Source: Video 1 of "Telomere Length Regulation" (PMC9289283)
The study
A review of how telomere length is gained, lost and regulated in embryonic and adult mammalian cells. It includes some of the author's own imaging of telomeres in living cells.

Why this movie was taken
To follow telomeres in living, cultured mouse embryonic stem cells. The cells express Venus-TRF1, a telomere-binding protein fused to a fluorescent protein (green). Spot brightness is taken as a guide to telomere length: more repeats bind more Venus-TRF1. No treatment is mentioned. Single panel, green on black; scale bar 2 µm, so the field is only about 8 µm wide. No clock is printed, and the frame interval of this file is not stated (a related analysis in the paper recorded positions every 10 s for 10 min). It is unsure whether this file is the movie described as a single cell (Supplementary Movie 1, as the file number suggests) or the one zoomed in on selected telomeres (Supplementary Movie 2, as the small field suggests). Both show the same kind of cell and marker.

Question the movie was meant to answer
How do individual telomeres move in a living cell, and is there any relation between a telomere's movement and its brightness?

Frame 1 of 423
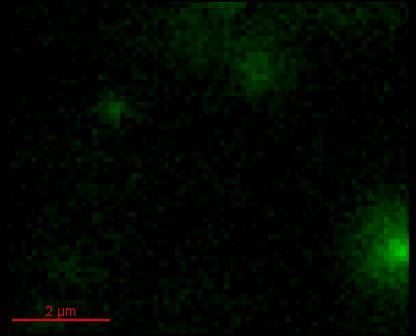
Mouse embryonic stem cells carry 40 chromosomes, so each nucleus holds at least 80 telomeres, where TTAGGG repeats are coated by the shelterin complex. TRF1, a shelterin protein, binds the double-stranded repeats as a dimer, so a longer repeat tract can hold more Venus-TRF1 and should shine brighter. In other cells, bound TRF1 exchanges with a free nuclear pool, more slowly at telomeric foci than elsewhere in the nucleus (PMC3068931), and telomeres jiggle by confined diffusion (PMC9302598), held by the attached chromatin. The experiment asks whether a telomere's mobility depends on how many repeats it carries, as its brightness would suggest.

At the start, Venus-TRF1 is concentrated at a few well-separated sites, as expected for telomeres scattered through an interphase nucleus, though no nuclear boundary is visible to confirm this. One site is strong and broad, partly cut off by the field edge; it may be a long telomere or several clustered together. A much weaker, compact focus about 6.5 µm away probably marks a single telomere with fewer repeats. Two or three more diffuse patches could be telomeres above or below the focal plane, whose depth would make them look dim whatever their length. Little signal lies between the foci, but the background is cut to black, so a dim pool of free Venus-TRF1 could be hidden. Movement cannot be judged yet.

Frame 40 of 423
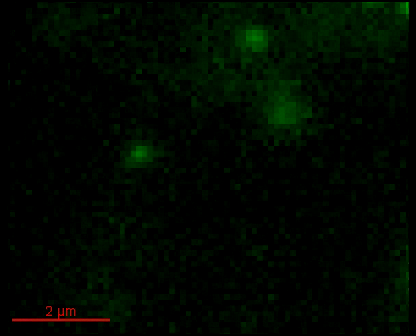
Much of the net telomere movement here is shared, as if the chromatin carrying these chromosome ends is being displaced as one body. The compact focus and the broad patch both end about 1 µm away in nearly the same direction, about 3 µm apart as before. A telomere that came into view beyond the patch keeps a spacing of about 1.5–1.8 µm, and the strong site moves the same way until it has nearly left the field. Nuclear movement within a migrating or shape-changing cell could do this, as could stage drift.

The compact focus already adds motion of its own. It zigzags in steps of up to nearly 0.5 µm, some against the general movement, while the patch's steps average 0.16 µm and the third telomere's 0.1 µm. A chromosome end on a looser chromatin tether would behave this way.

The compact focus also nearly vanishes twice and each time returns sharp. Its repeat tract cannot plausibly shrink and regrow that fast; it probably moved out of the focal plane and back, though some TRF1 exchange is possible. Single-frame brightness is therefore a poor guide to length here.

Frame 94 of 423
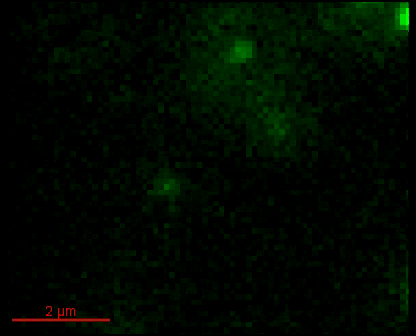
The telomeres now show motion of their own on top of the shared displacement. The isolated compact telomere moves about 0.9 µm net, closing on the former broad patch from about 3.0 to 2.5 µm, provided it is the same focus after each fading. The patch and the telomere beyond it move only about 0.3–0.4 µm net and stay 1.5–1.75 µm apart, as if their surrounding chromatin moves together. Nuclear rotation or deformation could also produce this difference.

The patch briefly sharpens into the brightest focus in the central field, then blurs again, so a single telomere (or tight cluster) moving through focus explains it better than a dispersed group. The isolated telomere is a faint haze for much of the first half of the interval while the patch is broad too. It then becomes sharp together with the patch, fades again while the patch stays sharp, and returns as the patch blurs. Their focus changes thus follow no common rule, which points to separate vertical motion more than to a common axial shift; the third telomere stays fairly steady. Reversals this quick argue against changes in repeat length; only in-focus brightness could suggest which telomere is longer.

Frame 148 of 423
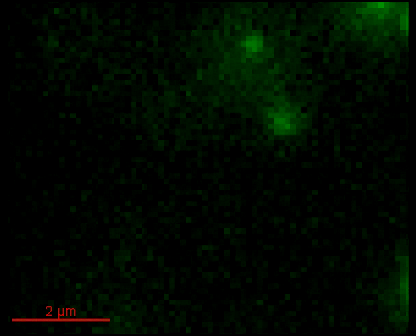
The isolated telomere roams on its own, while the former patch and the telomere beyond it move as a pair, about 1.6–1.75 µm apart. The isolated one closes on the patch from about 2.5 to 1.4 µm, spreads into a faint haze, reappears about 2 µm away and is lost again by this frame. The approach was a transient encounter with no lasting association. That fits chromatin-constrained diffusion, and with the pair's spacing so steady, drift alone cannot explain it.

The patch condenses into a compact, bright focus, then blurs, supporting a single telomere (or tight cluster) crossing focus. Soon after the closest approach the third telomere flares for a single image into a bright, broad site, then drops back, as the visible telomeres shift 0.2–0.4 µm the same way. A quick nuclear or stage jolt in depth could do this, though the patch hardly changes and the isolated telomere dims only slightly, so depths are not shared rigidly.

Near their closest approach, with both sharp, the patch carries about twice the Venus-TRF1 of the isolated telomere, suggesting more repeats, and it is the less mobile of the two. One pair cannot establish a relation.

At the edge, the original strong site briefly glows again where it left, while at least two other Venus-TRF1 sites show at a separate corner.

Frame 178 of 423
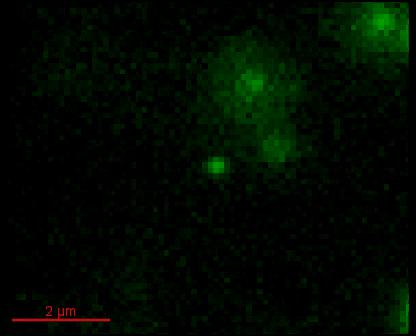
The isolated telomere makes the clearest independent move so far. It returns to focus about 2 µm from the former patch, near its last separation, so it is probably the same telomere. It stays compact while wandering in steps of up to 0.6 µm, then late in the interval drops out of sight for one image and reappears about 0.8 µm away, about 1.3 µm from the patch. The patch and the telomere beyond it shift no more than about 0.2 µm meanwhile, so drift or bulk nuclear movement cannot explain it. A locally more flexible chromatin tether could permit this excursion, though it cannot be told whether it was diffusive or directed.

Over the whole interval the pair moves about 0.55–0.8 µm and a different strong site moves the same way, farther into view. It came in from another edge and is not the first strong site, of which only a trace remains at the border; from here on it is the strong site. The pair's spacing narrows from about 1.7 to 1.4 µm, so the pair is only loosely coupled, although blur limits precision.

When the isolated telomere is sharpest, the patch is only as bright at its peak but broader, so it holds more Venus-TRF1 in total while out of focus. It then blurs further while the other stays focused, confirming that their depths change separately.

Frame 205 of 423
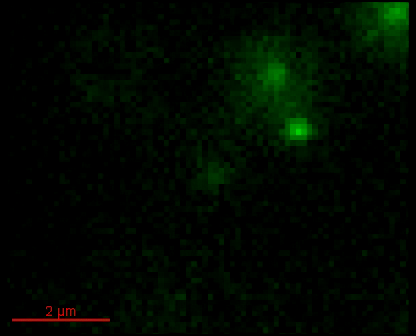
The isolated telomere makes a confined excursion: it jumps about 0.65 µm early while the former patch and the telomere beyond it hardly shift, then drifts back in smaller steps, passing close to where it began. Such out-and-back movement is what a tethered chromosome end would probably show, and gives no sign of sustained directed transport.

The other two move about 0.5–0.6 µm net in the same direction as the strong site, 1.4 µm apart at the start and about 1.2 µm at the end. The isolated telomere does not follow, ending only 0.2 µm from its start after a path of about 2.7 µm, so its gap to the patch widens from about 1.3 to 1.9 µm. Their last approach was again transient.

The patch stays blurred for most of the interval, then becomes compact and brighter than the isolated telomere, which fades in the final step. Opposite changes like this could reflect a tilt or a shared shift acting on different depths, but earlier the two blurred and sharpened together as well as apart, so separate vertical motion is the simpler reading. The patch's higher peak again suggests more repeats, with less local movement, but still from one pair.

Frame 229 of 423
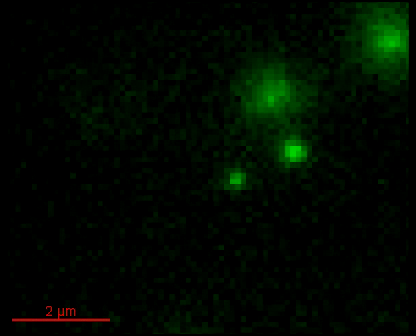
The isolated telomere has made another excursion toward the former patch. It stays about 2 µm away at first, then closes to 1.3 µm late on, mostly in one quick step of about 0.4 µm while the patch barely moves. It approached to this distance before, then retreated. Recurrence suggests a tethered chromosome end repeatedly exploring the same limited space, though random wandering could also give it, and contact is not seen.

The patch, the third telomere and the strong site all shift 0.4–0.6 µm the same way. The pair's spacing holds near 1.3 µm, so bulk nuclear movement or drift dominates their motion.

The isolated telomere sharpens, blurs and sharpens again while the patch stays compact, so their focus changes are not simply opposite. With both sharp at the end, the patch again carries more Venus-TRF1. The third telomere stays broad throughout, probably out of focus or a cluster, so its repeat content cannot be ranked against theirs by peak brightness.

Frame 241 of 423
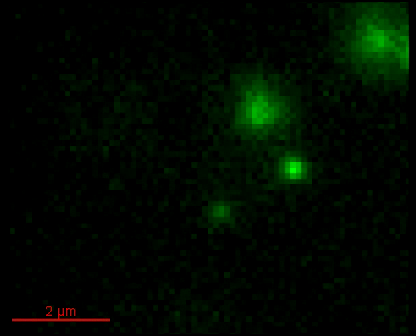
The isolated telomere swings around the former patch instead of simply nearing and leaving it. It jumps about 0.7 µm, pauses, swings about 0.9 µm back across, then partly reverses. That path exceeds 2 µm but leaves it only about 0.7 µm from its start, while the patch takes steps below 0.2 µm. Repeated reversal within a small area fits diffusion on a flexible chromatin tether, and argues against steady transport. Its separation from the patch only widens from 1.3 to 1.7 µm, so the spacings I have been quoting understate its sideways motion.

The patch and the third telomere creep about 0.4 µm, and the strong site only about 0.2 µm in a somewhat different direction, suggesting slight nuclear rotation or deformation beyond pure drift.

The isolated telomere dims and broadens, probably leaving focus, so its lower signal now says little about length. The patch stays sharp, bright and less mobile, extending the same single comparison. Additional Venus-TRF1 appears beside the strong site, perhaps a neighbouring telomere.

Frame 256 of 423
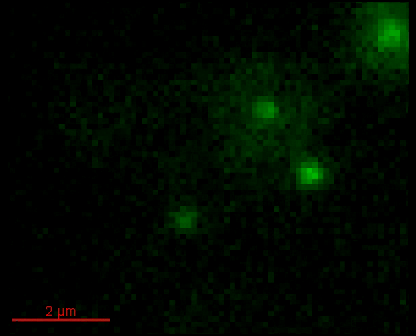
The third telomere now looks like a dim core inside a wide halo. Its broad signal spreads and dims until the core stands out by the end, but the core sits at the centre of the halo, so one strongly defocused telomere (or tight cluster) explains it better than two sites at different depths. The patch and the isolated telomere broaden in the same image, so the nucleus or the stage probably shifted slightly in depth there.

The isolated telomere nearly fades, returns about 0.4 µm away, then moves outward, ending about 0.7 µm from its start. The former patch shifts about 0.4 µm roughly the opposite way, so their gap widens steadily from 1.7 to 2.75 µm, beyond any recent separation, while the patch and third telomere stay about 1.3–1.6 µm apart. Common drift cannot separate them, but nuclear stretching or rotation could contribute. The tether evidently allows wider roaming than recent excursions suggested, and a short outward run does not show directed transport.

The patch peaks brighter, then loses about a third of its peak as it broadens; it remains brighter and less mobile, still only one comparison.

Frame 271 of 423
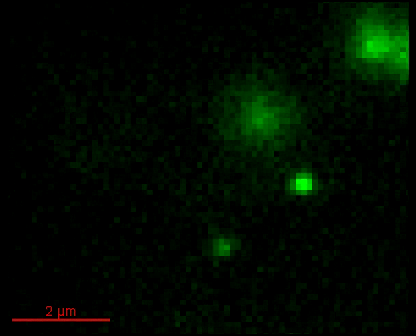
The isolated telomere reverses its outward run, as expected of a chromosome end exploring space on a flexible tether rather than being transported. It zigzags over about 2.5 µm for a net move near 1 µm, while its gap to the former patch falls from about 2.75 to 1.9 µm, then ends near 2.1 µm. The patch takes smaller steps, at most 0.3 µm, and ends about 0.25 µm away, so shared displacement cannot explain the return.

The patch becomes compact and stays sharply bright. The isolated telomere also stays compact but holds less than half the patch's Venus-TRF1, so it probably carries fewer repeats and moves more; this is still one comparison.

The third telomere's core and halo stay concentric as the core merges into a brighter, broad patch, which again fits one out-of-focus telomere. The strong site slides further into the field, and Venus-TRF1 beside it reappears, supporting a neighbouring telomere.

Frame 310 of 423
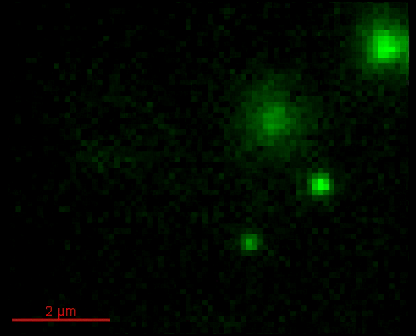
The isolated telomere keeps moving more than its brighter neighbour, as a chromosome end on a looser tether would. It covers nearly 3 µm in steps of up to 0.46 µm to end about 0.55 µm from its start; the former patch covers about 2 µm in steps below 0.3 µm, much of it shared with the third telomere. Once the shared part is removed, the isolated telomere moves roughly 0.3 µm per new image and the patch about 0.1 µm, so the difference in mobility holds.

The isolated telomere spreads into a haze for one image, refocuses near the same place, then swings aside and back by 0.3–0.45 µm, blurring again as it does so; it probably moves in depth too. Its gap to the patch ranges from about 1.4 to 2.1 µm and ends at 1.9 µm, without contact.

Late on, all four sites move the same way, so nuclear movement or drift dominates for a while. The patch moves furthest, about 0.45 µm against 0.2–0.3 µm for the others, so it adds motion of its own or the nucleus deforms unevenly.

The patch holds about twice the Venus-TRF1 of the isolated telomere with both in focus. The third telomere keeps its concentric core and halo, favouring one defocused site. The strong site's core brightens, probably nearing focus.

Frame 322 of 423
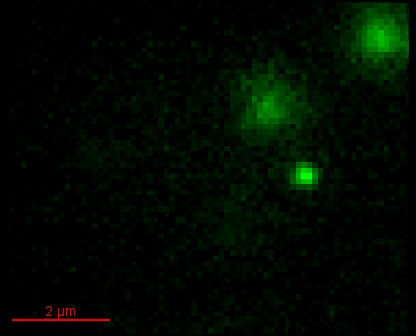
Several telomeres appear to leave the focal plane together, probably because the nucleus shifts or tilts in depth. In the final step the isolated telomere is reduced to a faint haze near its last position, and the strong site and the third telomere dim and spread, while all the visible sites move about 0.1–0.2 µm the same way. The former patch stays compact and bright, so general bleaching or widespread Venus-TRF1 release is unlikely. It may lie nearer the middle of the focal depth, or move separately; this partly revives the shared axial shift, and a stage focus drift would look similar.

Before fading, the isolated telomere blurs once and refocuses, and its gap to the patch closes from about 1.9 to 1.6 µm, without contact. It moves only about 0.35 µm net while trackable, and the patch moves about as far over the interval. The proposed link between more Venus-TRF1 and less movement therefore gains no support here.

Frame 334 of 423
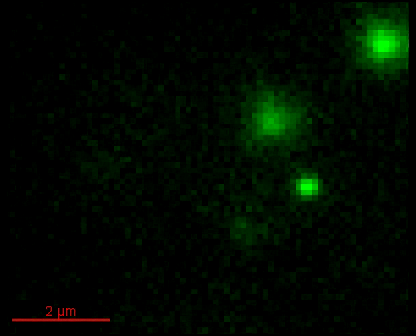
The telomere population is partly returning to focus, but not in unison, so a common shift of the nucleus in depth is at most part of the explanation. The isolated telomere refocuses weakly first, while the strong site and third telomere are still spread. It then blurs again as the strong site's core brightens, and is only faintly visible at the end. This weakens the shared axial shift I had revived and points to separate vertical motion or nuclear deformation. The recovery of Venus-TRF1 at the strong site also argues that its dimming was not bleaching.

In the plane, the former patch, third telomere and strong site first creep about 0.2 µm one way, then largely reverse sideways in one step, so their motion is still mostly shared. Between its two faint sightings the isolated telomere moves about 0.45 µm around the patch, keeping a gap near 1.6 µm, as a tethered chromosome end might. The patch stays sharp and bright, while the isolated telomere's blur prevents a fair comparison of repeat content or mobility.

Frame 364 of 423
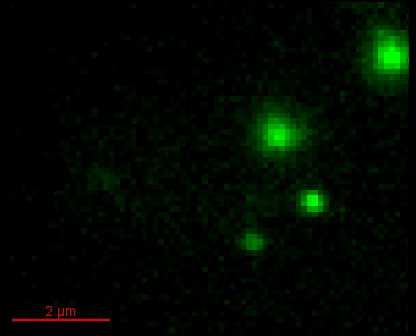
The isolated telomere roams on its own again, then fails to follow when its neighbours shift. It first moves about 0.6 µm toward the former patch, reaching about 1.2 µm, its nearest approach so far, then reverses about 0.4 µm and takes mostly smaller steps; over the same time the patch's steps mostly stay at or below about 0.15 µm. Late on the patch moves about 0.4 µm, and the third telomere and strong site 0.2–0.3 µm, in broadly the same direction, while the isolated telomere hardly moves. Its own motion probably cancelled a shared nuclear shift or drift. Their gap then widens to 1.4–1.65 µm, and no contact is seen.

The isolated telomere is compact for much of the interval, yet holds only about half the patch's Venus-TRF1, so it probably carries fewer repeats. Its greater roaming supports the link with mobility, though this is still one pair.

The third telomere spreads as the isolated one first sharpens, but later both blur and recover together, so vertical motion is only partly shared. Its broad signal ends as one brighter core, further favouring a single site, or tight cluster, nearing focus.

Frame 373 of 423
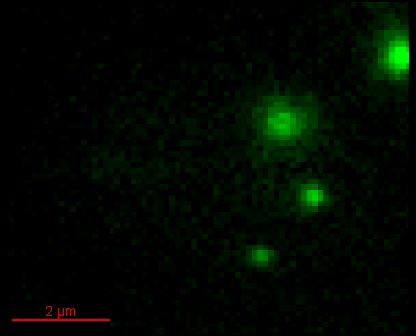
The isolated telomere keeps making its own small, reversing moves, as expected of a chromosome end diffusing on a chromatin tether. It first steps about 0.4 µm away from the former patch, moves about 0.25 µm sideways, then goes back about 0.4 µm, ending only about 0.35 µm from its start. The patch steps 0.2 µm or less and ends about 0.1 µm away, so most of this roaming is local. Their gap opens from about 1.5 to 1.6 µm.

In the last step the isolated telomere and patch shift to the same side, while the third telomere moves mainly at right angles to this. Slight nuclear rotation or deformation could explain that better than pure drift.

The third telomere dims and spreads again, reversing its approach to focus, and the patch softens while the isolated telomere stays compact. Their brightness difference therefore narrows, probably through depth rather than TRF1 loss. The pair still shows the dimmer telomere moving more, but this remains one comparison.

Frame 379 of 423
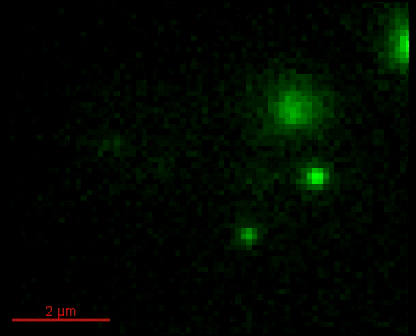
The isolated telomere again breaks away from its neighbours, then moves with them. It first moves about 0.6 µm while the former patch, third telomere and strong site shift only 0.1–0.2 µm, so most of that move is its own, as a flexible chromatin tether would allow. It then partly reverses sideways as the patch and third telomere shift about 0.25 µm broadly the same way, probably because the nucleus moves or drifts. Its gap to the patch opens from about 1.6 to 1.85 µm early and then holds.

The patch sharpens and its Venus-TRF1 peak rises again, while the isolated telomere stays compact and dimmer. This supports depth, not TRF1 loss, as the cause of their earlier narrowing in brightness, and the dimmer one still roams more in this single pair. The third telomere spreads and dims further, so focus changes remain unsynchronised. A faint, persistent haze far from the others may be another out-of-focus telomere.

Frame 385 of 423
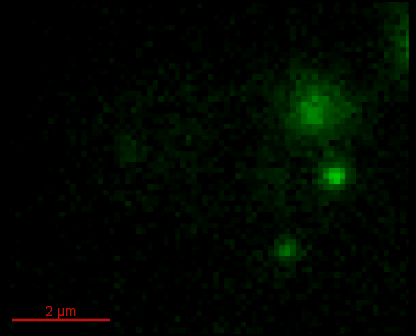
The isolated telomere lags behind its neighbours and then overshoots them, so its own tethered motion is laid over a shared displacement. The former patch and third telomere first shift about 0.25–0.3 µm while the isolated telomere moves only about 0.1 µm and blurs. It then jumps about 0.75 µm in the same general direction and partly refocuses, as they move only 0.1–0.2 µm more. Its gap to the patch widens from about 1.85 to 2.05 µm and returns to 1.8 µm, with its bearing from the patch changed by only about 15°, so the overshoot largely restores their arrangement.

The faint haze about 4 µm away shifts with the patch, which supports its being an out-of-focus telomere. Motion shared across that distance fits nuclear movement or stage drift better than local chromatin motion.

The strong site slides almost out of the field, and the patch and third telomere dim. A modest common depth shift is likely; bleaching is less so, because the isolated telomere, although slightly blurred, still holds nearly the Venus-TRF1 signal it had at the start. The dimmer telomere again roams more, in the same single pair.

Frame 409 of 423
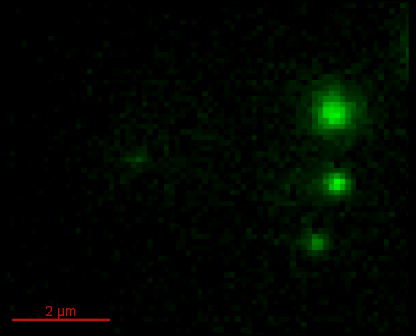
The third telomere now comes into focus as one round, compact Venus-TRF1 site. It stays spread out for most of the interval, then condenses quickly at the end, as a single defocused telomere or tight cluster would. It peaks about as brightly as the former patch but is wider and holds about twice as much Venus-TRF1, so it is probably a longer telomere, or a tight cluster. The faint haze also sharpens into a weak focus, as a telomere would. These recoveries argue against bleaching as the main cause of the recent dimming.

The isolated telomere zigzags about 1.6 µm, nearly twice the path of the patch, and ends about 0.65 µm away. Its gap to the patch starts near 1.8 µm and closes gradually to about 1.3 µm without contact, repeating its tethered approach.

The dimmest of the three again moves most. Step by step the third telomere and patch travel alike, about 0.9 and 0.8 µm, although the third ends about 0.4 µm from its start and the patch only 0.15 µm; the third's early blur makes its distance uncertain.

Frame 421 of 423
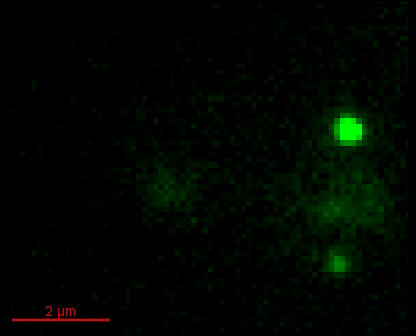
The third telomere reaches its sharpest focus yet and becomes the brightest site here, so the former patch, long the reference for high Venus-TRF1, probably does not carry the most repeats. It now holds about four times the signal of the isolated telomere, and about twice what the patch held when sharp; its peak is at the top of the display range, so even this may be too low. Last interval's width was therefore partly defocus, and its compactness now suggests one long telomere, although a cluster below the resolution limit would look the same.

Meanwhile the former patch goes from a sharp focus to a broad, faint halo, losing much of its peak at once and the rest by the end. It probably leaves the focal plane; bleaching would not spare its brightening neighbour. A depth shift or nuclear tilt could bring one into focus while losing the other.

The last trace of the strong site is gone at the field edge as the remaining telomeres move in broadly the same direction. The isolated telomere travels about 1.1 µm, with one backward step and a final jump of about 0.5 µm, against 0.6 µm for the third. This second comparison again pairs dimmer with more mobile, but few telomeres and shared displacement leave the relation unproven.

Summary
In these mouse embryonic stem cells, shelterin coats the chromosome ends, and Venus-TRF1 marks them by binding the telomeric repeats. Each telomere is tethered by its chromatin, so it should jiggle within a limited space while also riding on any nuclear movement. The frame interval is unstated, and each new image is held for three frames, so times are frame numbers and the movie holds about 140 time points.

Through about frame 40, the visible telomeres shifted by about 1 µm net, largely together, through nuclear movement or stage drift. The isolated telomere zigzagged on its own throughout, with clear reversals at 205, 241 and 271. The former patch and third telomere stayed about 1.2–1.8 µm apart. Shared shifts continued, notably near 310, 364 and 385. The strong site of frame 1 left by the field edge; the strong site of the later frames is a different one.

Telomeres faded and returned, often out of step, as they probably crossed the focal plane. The isolated telomere's in-focus signal was about the same at the end as near the start, so bleaching was slight. By 421 the third telomere, diffuse for most of the movie, was the sharpest and brightest site, while the patch had spread into a faint halo. No lasting contact between telomeres was seen.

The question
The movie largely answers the movement part. Telomeres make small, reversing steps on top of shared displacement. The isolated telomere's displacement relative to the patch stops growing after about eight new images and stays near 0.7 µm for a while, as expected for constrained diffusion; slower drift of the gap follows. No sustained directed transport is evident. Without a known interval, diffusion rates cannot be given.

It supports, but does not prove, a relation with brightness. With shared motion removed, the dim isolated telomere moved about 0.3 µm per new image over most of the movie, and about 0.2 µm late on. The patch and third telomere moved about 0.1 µm or less, and the strong site at most about 0.16 µm. Uncertainty in locating so dim a focus should be far smaller. In focus, isolated telomere, patch and third hold Venus-TRF1 in a ratio near 1:2:4, yet the patch and third moved about equally, so there is no smooth scaling. This agrees with the authors' statement that faint telomeres move faster, but only one dim telomere could be followed, and out-of-focus brightness remains an unreliable guide to length.

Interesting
1. The third telomere and former patch kept similar spacing while the isolated telomere roamed. Their chromatin could be physically coupled, or simply stiffer locally. Confidence is low, because bulk motion explains much of it. Drift-corrected 3D tracking of many pairs, with labelled chromosome arms, would test this.

2. The isolated telomere repeatedly came within about 1.2–1.4 µm of the patch and then retreated (112, 178, 229, 307, 340), and was as close again at 409. Overlapping tethered territories could cause this, or chance. The approaches are fairly certain, though identity after each fading is not, and their meaning is unclear. Comparing encounter rates with simulated confined walks, and after chromatin or actin disruption, would help.

3. The third telomere ended with about four times the Venus-TRF1 of the isolated one with both compact (421). One nucleus may hold very unequal repeat tracts, or this site may be a cluster. I am fairly sure of the unequal Venus-TRF1, but not of its cause. Volumetric imaging followed by quantitative telomere FISH and super-resolution on the same cell could distinguish them.

